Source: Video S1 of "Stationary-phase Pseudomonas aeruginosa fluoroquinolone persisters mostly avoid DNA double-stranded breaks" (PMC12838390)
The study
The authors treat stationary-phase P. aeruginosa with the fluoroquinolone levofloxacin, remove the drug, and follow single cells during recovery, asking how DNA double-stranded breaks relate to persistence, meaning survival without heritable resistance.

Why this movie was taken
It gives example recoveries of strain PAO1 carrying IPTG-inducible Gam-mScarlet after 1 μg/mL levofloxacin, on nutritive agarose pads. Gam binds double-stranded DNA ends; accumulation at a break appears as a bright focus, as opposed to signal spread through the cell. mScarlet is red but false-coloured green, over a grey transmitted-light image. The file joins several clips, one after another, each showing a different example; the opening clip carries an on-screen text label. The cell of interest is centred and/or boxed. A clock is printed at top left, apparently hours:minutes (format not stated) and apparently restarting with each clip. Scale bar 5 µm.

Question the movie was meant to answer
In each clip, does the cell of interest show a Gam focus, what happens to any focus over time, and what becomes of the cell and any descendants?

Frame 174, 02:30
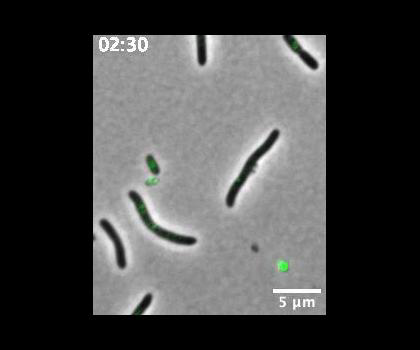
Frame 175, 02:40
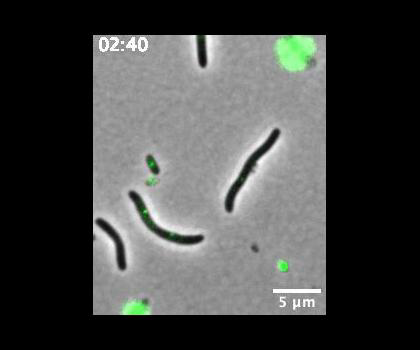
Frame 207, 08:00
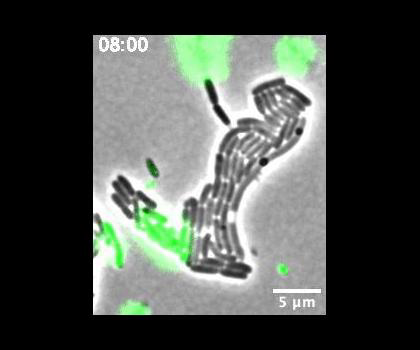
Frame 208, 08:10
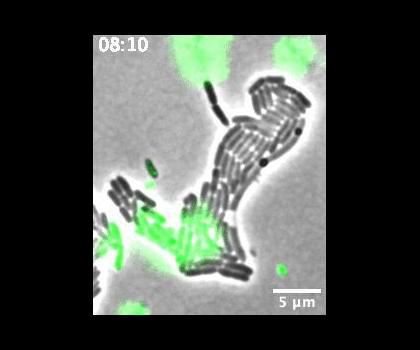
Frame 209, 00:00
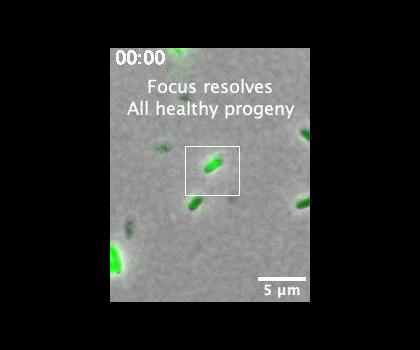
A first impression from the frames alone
A filament dies without bursting: it turns phase-pale with two fixed dark bodies and never becomes fluorescent. Seen: from about 04:10 this filament stops lengthening, loses phase density and shows two sharp dark round bodies, ring-like at 04:50. They keep their places for about four hours. No bright cloud forms and the ghost stays dark even beside bright debris. An early Gam spot near its midcell (about 01:20) had already faded. Inference: this looks like a second death route, slow leakage with the wall intact, distinct from the explosive deaths elsewhere. It also tests the cloud problem: if a DNA stain were in the pad, a permeable cell still holding DNA should light up. Its darkness implies an intact barrier, lost or degraded DNA, or no stain. The dark bodies could be condensed cytoplasm, protein or polyphosphate inclusions, or collapsed membrane.

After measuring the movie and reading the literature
Two drug-damaged cells fade instead of bursting
After levofloxacin treatment, one long Pseudomonas cell slowly faded to a pale shell holding two dark specks instead of bursting into a bright cloud, and a shorter cell of another strain did much the same.

What cannot be tested comes first. The films carry no membrane, permeability or DNA dye, and no drug-free film was supplied. Fading is seen; death, leakage and the nature of the dark specks are inferred.

Most damaged cells here end in a bright cloud. In S1 clip 4, four of five unboxed growing cells ended with bright signal and one did not (by eye). That one filament is steady at 0.14-0.17 of background until frame 177, then climbs to 0.21 (180), 0.30 (184) and 0.35 (188), reaching about 0.6 over much of its length by 192. A lone cell in the same frames stays at 0.13-0.15, so focus and display scaling are not the cause. No green appears along the filament as it fades. Two dark bodies show from about frame 183 to the end.

The first account needs repair. Fading begins 20-60 minutes before 04:10, and the filament goes on lengthening until about frame 188. The bodies shift, 33 to 54 px apart, as the colony moves the ghost. The ghost parts in two at frame 207.

One cell in Video S2, strain PA14, does much the same: 0.17 to 0.56, with dark bodies and no cloud of its own. That makes two cells in two films.

Several measurements cut against tidy readings. The filament's lower end brightened most, but the healthy tip beside it also brightened, 0.12 to 0.28, and the S2 cell faded evenly. A pole-first wave is therefore dropped. Both fading cells were touched by a neighbour; in S1 slight fading preceded contact by a frame or two, so contact is unlikely but not excluded. Both cells lengthened while fading, the S2 cell more than twofold, which fits dilution during growth and sits badly with 'shrinking' lysis.

The best reading remains loss of contents without bursting, perhaps after growth outran synthesis. The specks may be condensed cytoplasm or inclusions unmasked by the paling. The proposed cloud test fails: no stain is listed, and the reporter had dropped below display beforehand.

The second route is not new. The source Methods score 'explosive lysis or shrinking lysis and loss of phase contrast', though Figs 1, 2, S1 and S2 never separate the two. The same group reported gradual loss of membrane integrity under levofloxacin, and condensation is known in E. coli. What is left is small: lasting dark bodies in two cells.

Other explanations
1. Growth without synthesis, that is dilution of mass in a living or dying cell: both cells lengthen as they fade; against, S1 gains only about 14% in length from 180 to 188 while intensity goes from 0.21 to 0.35, then fades on with length almost flat. About 20%, and it may precede leakage.
2. Contact killing by the neighbour: tip contact at 179-180 in S1, about 202 in S2 with fading from 203-204. Against: in S1 the near pole reads 0.20 at 178 with the gap still 12 px, though that rise is small; the S2 fading is not pole-first; cells touch throughout the colonies without obvious fading. 2 of 2 faders were touched, so not excluded. About 10%.
3. Focus, display or halo alone: the isolated control is stable and the fading continues far beyond the halo rise in the boxed tip. About 5%.
4. Nature of the bodies, a separate question: polyphosphate or protein inclusions, unmasked as the cell pales, about 35%. Polyphosphate granules occur in P. aeruginosa (abstract).
5. DNA-stain test: moot. No stain is listed in the pad, and the reporter had fallen below display before fading, so darkness says nothing about DNA or barrier.

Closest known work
PMC12838390 (source, opened): names a non-explosive class; no images or counts of it, nothing on dark bodies.
PMC10896071 (opened in passages; nearest, same lab): stationary-phase P. aeruginosa during levofloxacin shows explosive lysis, filamentation and gradual loss of membrane integrity by PI; delta-recA cells lengthen but do not lyse explosively. Differs: during treatment, with dyes; no dark bodies described in the passages read; its figures and videos not viewed.
PMC8055701 (opened in passages): fluoroquinolone-induced cytoplasmic condensation, phase-light beside phase-dark regions, then lysis, in E. coli and B. subtilis. Differs in species, speed and drug still present.
PMC4834629, PMC8131026 (abstracts only): endolysin and holins behind explosive lysis. PMC9239181 (abstract only): polyphosphate granules.
Left as new: discrete dark bodies lasting hours inside fading P. aeruginosa during drug-free recovery, 2 cells.

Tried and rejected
Pole-first fading: rejected, because the healthy boxed tip also brightened and the S2 cell faded evenly. Contact as trigger: not supported in S1, but 2 of 2 faders were touched. Automatic tracking of body A in a check jumped to a neighbour from frame 189; redone with hand seeds in a check. The axis trace at 191 and lower octiles at 194-196 ran off the cell; not used. Quarter 3 at 189-190 may be biased by halo. The S2 dark-pixel measure in a check showed no steady fading (0.12 at 202, 0.24 at 206, 0.11 at 218, 0.22 at 230); it selects the darkest pixels, hence the dark bodies, and was replaced by an axis median.

